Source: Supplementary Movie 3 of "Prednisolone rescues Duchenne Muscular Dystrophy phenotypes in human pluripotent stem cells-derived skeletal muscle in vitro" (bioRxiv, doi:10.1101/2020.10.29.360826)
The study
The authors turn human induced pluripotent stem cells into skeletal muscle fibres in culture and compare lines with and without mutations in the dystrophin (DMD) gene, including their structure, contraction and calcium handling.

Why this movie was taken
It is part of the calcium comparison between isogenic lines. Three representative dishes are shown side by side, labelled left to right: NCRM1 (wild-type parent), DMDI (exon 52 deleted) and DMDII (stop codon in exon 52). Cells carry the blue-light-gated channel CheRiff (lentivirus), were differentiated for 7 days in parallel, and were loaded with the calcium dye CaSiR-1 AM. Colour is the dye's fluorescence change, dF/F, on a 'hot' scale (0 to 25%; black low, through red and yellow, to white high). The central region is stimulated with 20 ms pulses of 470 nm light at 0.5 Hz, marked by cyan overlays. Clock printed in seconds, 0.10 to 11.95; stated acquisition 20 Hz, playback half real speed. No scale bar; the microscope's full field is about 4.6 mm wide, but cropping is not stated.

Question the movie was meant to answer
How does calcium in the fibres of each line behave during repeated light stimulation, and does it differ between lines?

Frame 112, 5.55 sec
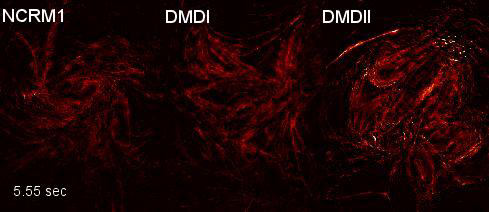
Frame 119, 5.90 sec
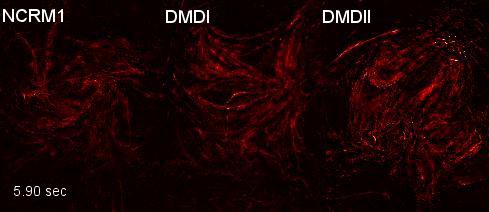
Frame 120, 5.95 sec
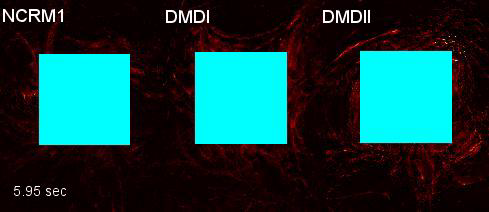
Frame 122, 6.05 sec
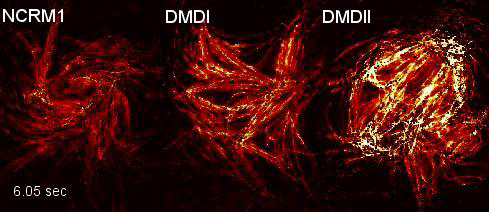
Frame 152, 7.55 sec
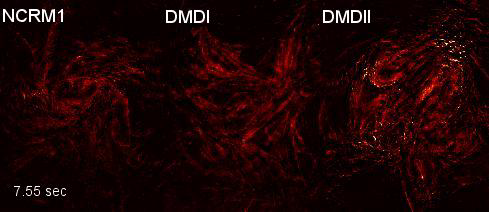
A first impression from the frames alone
One short fibre segment clears calcium late after every pulse. Seen: after all four pulses a short smooth segment stays bright while neighbours dim, and is still about twice as bright some 1.6 s later. It dims between pulses, so recovery is delayed rather than absent. Its place and shape repeat, and it lacks the speckle seen at moving junctions. Inference: a local shortage of SERCA, a larger SR load, strong buffering, membrane leak, more dye or a more immature part of a fibre could each cause this. A fixed part of a shared cytoplasm behaving differently would suggest calcium handling that varies locally along a multinucleated fibre, though stacked fibres could imitate it.

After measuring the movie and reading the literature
One fibre segment stays bright, cause undecided
One short stretch of muscle in one dystrophin-mutant dish stayed brightest after all four light pulses, but once its signal was back within the colour range it faded no slower than the dish average, so a very strong signal cut off by the display may explain much of the delay and slower calcium removal is not shown.

What cannot be decided comes first. The movie is cut off at 25% dF/F, compressed and not motion-corrected, so the cause of this segment's behaviour is untested.

The segment itself is real. In one DMDII dish, a smooth strip at x 430, y 88 stays bright after 4 of 4 pulses. Its half-fall is 1.21-1.31 s, and late in each cycle it still shows about 5-6%, against 1.4% in the fibres around it. It is dark before stimulation. Among DMDII bars of similar brightness, 0 of 51 have as long a half-fall; among same-area patches, 4 of 204 reach 1.25 s.

Staying bright is not the same as clearing slowly. Once the strip has dropped back into the colour range, after 1.2 s, its time constant is 0.96 s. The other DMDII pixels give 0.93 s, near neighbours 0.73 s and the wild-type panel 1.07-1.25 s. In DMDII, 106 of 204 patches are as slow or slower. The late fade is therefore ordinary for the dish, although slower than next door.

What is unusual is the early plateau. A dish-typical trace scaled to the strip's tail would peak near 31%, above the display ceiling, and the paper's own map runs to 50%. I simulated this clipping pixel by pixel. It lengthens half-fall to 1.10-1.15 s, from 0.90 s in unclipped DMDII pixels of peak 10-20%, but the strip shows 1.25-1.30 s. Clipping therefore accounts for over half of the excess and leaves some unexplained. Strip pixels that read below the ceiling also fall slowly at first (1.06 against 0.74 s in 98 pixels). Blur from clipped neighbours or errors in reading the colours could produce this; three ways of decoding give peaks of 19.3-21.4%.

Motion and overlap remain open. The adjoining stripe is unusually dark, the strip's profile narrows as it fades, and my registration test could not see motion.

Slow patches are not confined to DMDII: DMDI has a larger one and NCRM1 two small ones. Neither of 2 other calcium movies gives a clean match, and two of their four panels cannot be tested.

The paper reports only dish-average relaxation and mentions SERCA as a possibility. The nearest paper opened shows different calcium amplitudes in trunk and branch of malformed mdx fibres, not different decay.

My weighting is 45% strong signal plus clipping, 30% real local kinetics, 25% motion or overlap. A link to dystrophin, SERCA or fibre maturity is not supported by this single segment.

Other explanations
1. Truly slower local calcium removal, or a larger and longer release, about 30%. For: 4 of 4 pulses; early fall slow even in apparently unclipped pixels; about 0.15 s of half-fall not explained by clipping; slower than near neighbours. Against: late tau ordinary for the dish (106 of 204 patches as slow or slower) and shorter than in the wild-type panel. SERCA, buffering, leak and immaturity are all untested.
2. Contraction, or an overlapping or defocused fibre, about 25%. For: speckle and dark stripes, the adjoining stripe having tail/peak 0.08-0.10; 10% of neighbour tail values at the display floor against 0%; static baseline and no motion correction described in the image-processing text; profile narrows from 7 to 4.5 px and its centroid moves about 0.6 px. Against: smooth, fixed peak position. My registration test was blind to motion.
3. Random noise or copied frames: rejected (no duplicates; four repeats).

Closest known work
Nearest opened: PMC4425971. Evoked calcium amplitude differs between trunk and branch of one malformed mdx fibre; time to peak does not. Same: local amplitude difference in a dystrophic fibre. Different: adult mouse, branches are lower, no local slow decay. Left as new, if real: a local difference in the early fall in cultured human fibres. PMC3841141 (opened): calstabin1 loss delays calcium removal in tetanus, little on single twitches; whole fibres, drug-induced. PMC8615222 (opened at keyword passages): DMD iPSC myotubes have calcium overload and STIM1-Orai1 involvement; no local decay in the passages read. Other hits were seen as search openings only; none described a fixed slow segment.

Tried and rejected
My earlier conclusion that clipping explains most of the delay and that the finding is an artefact: withdrawn, because the clip model leaves about 0.15 s of half-fall and unclipped pixels are slow early. Ring-only comparison overstated slowness. The 'square' trace in a check used the NCRM1 square by mistake and is not a DMDII control. Pattern registration gave about zero shift even at speckled junctions, so it is uninformative. The 12-to-6% fall time depends on absolute level. Scaled-trace misfit near 0.85 s (1.17) is matched or exceeded by 23 of 204 control patches, so it is not exceptional. Checks failed.

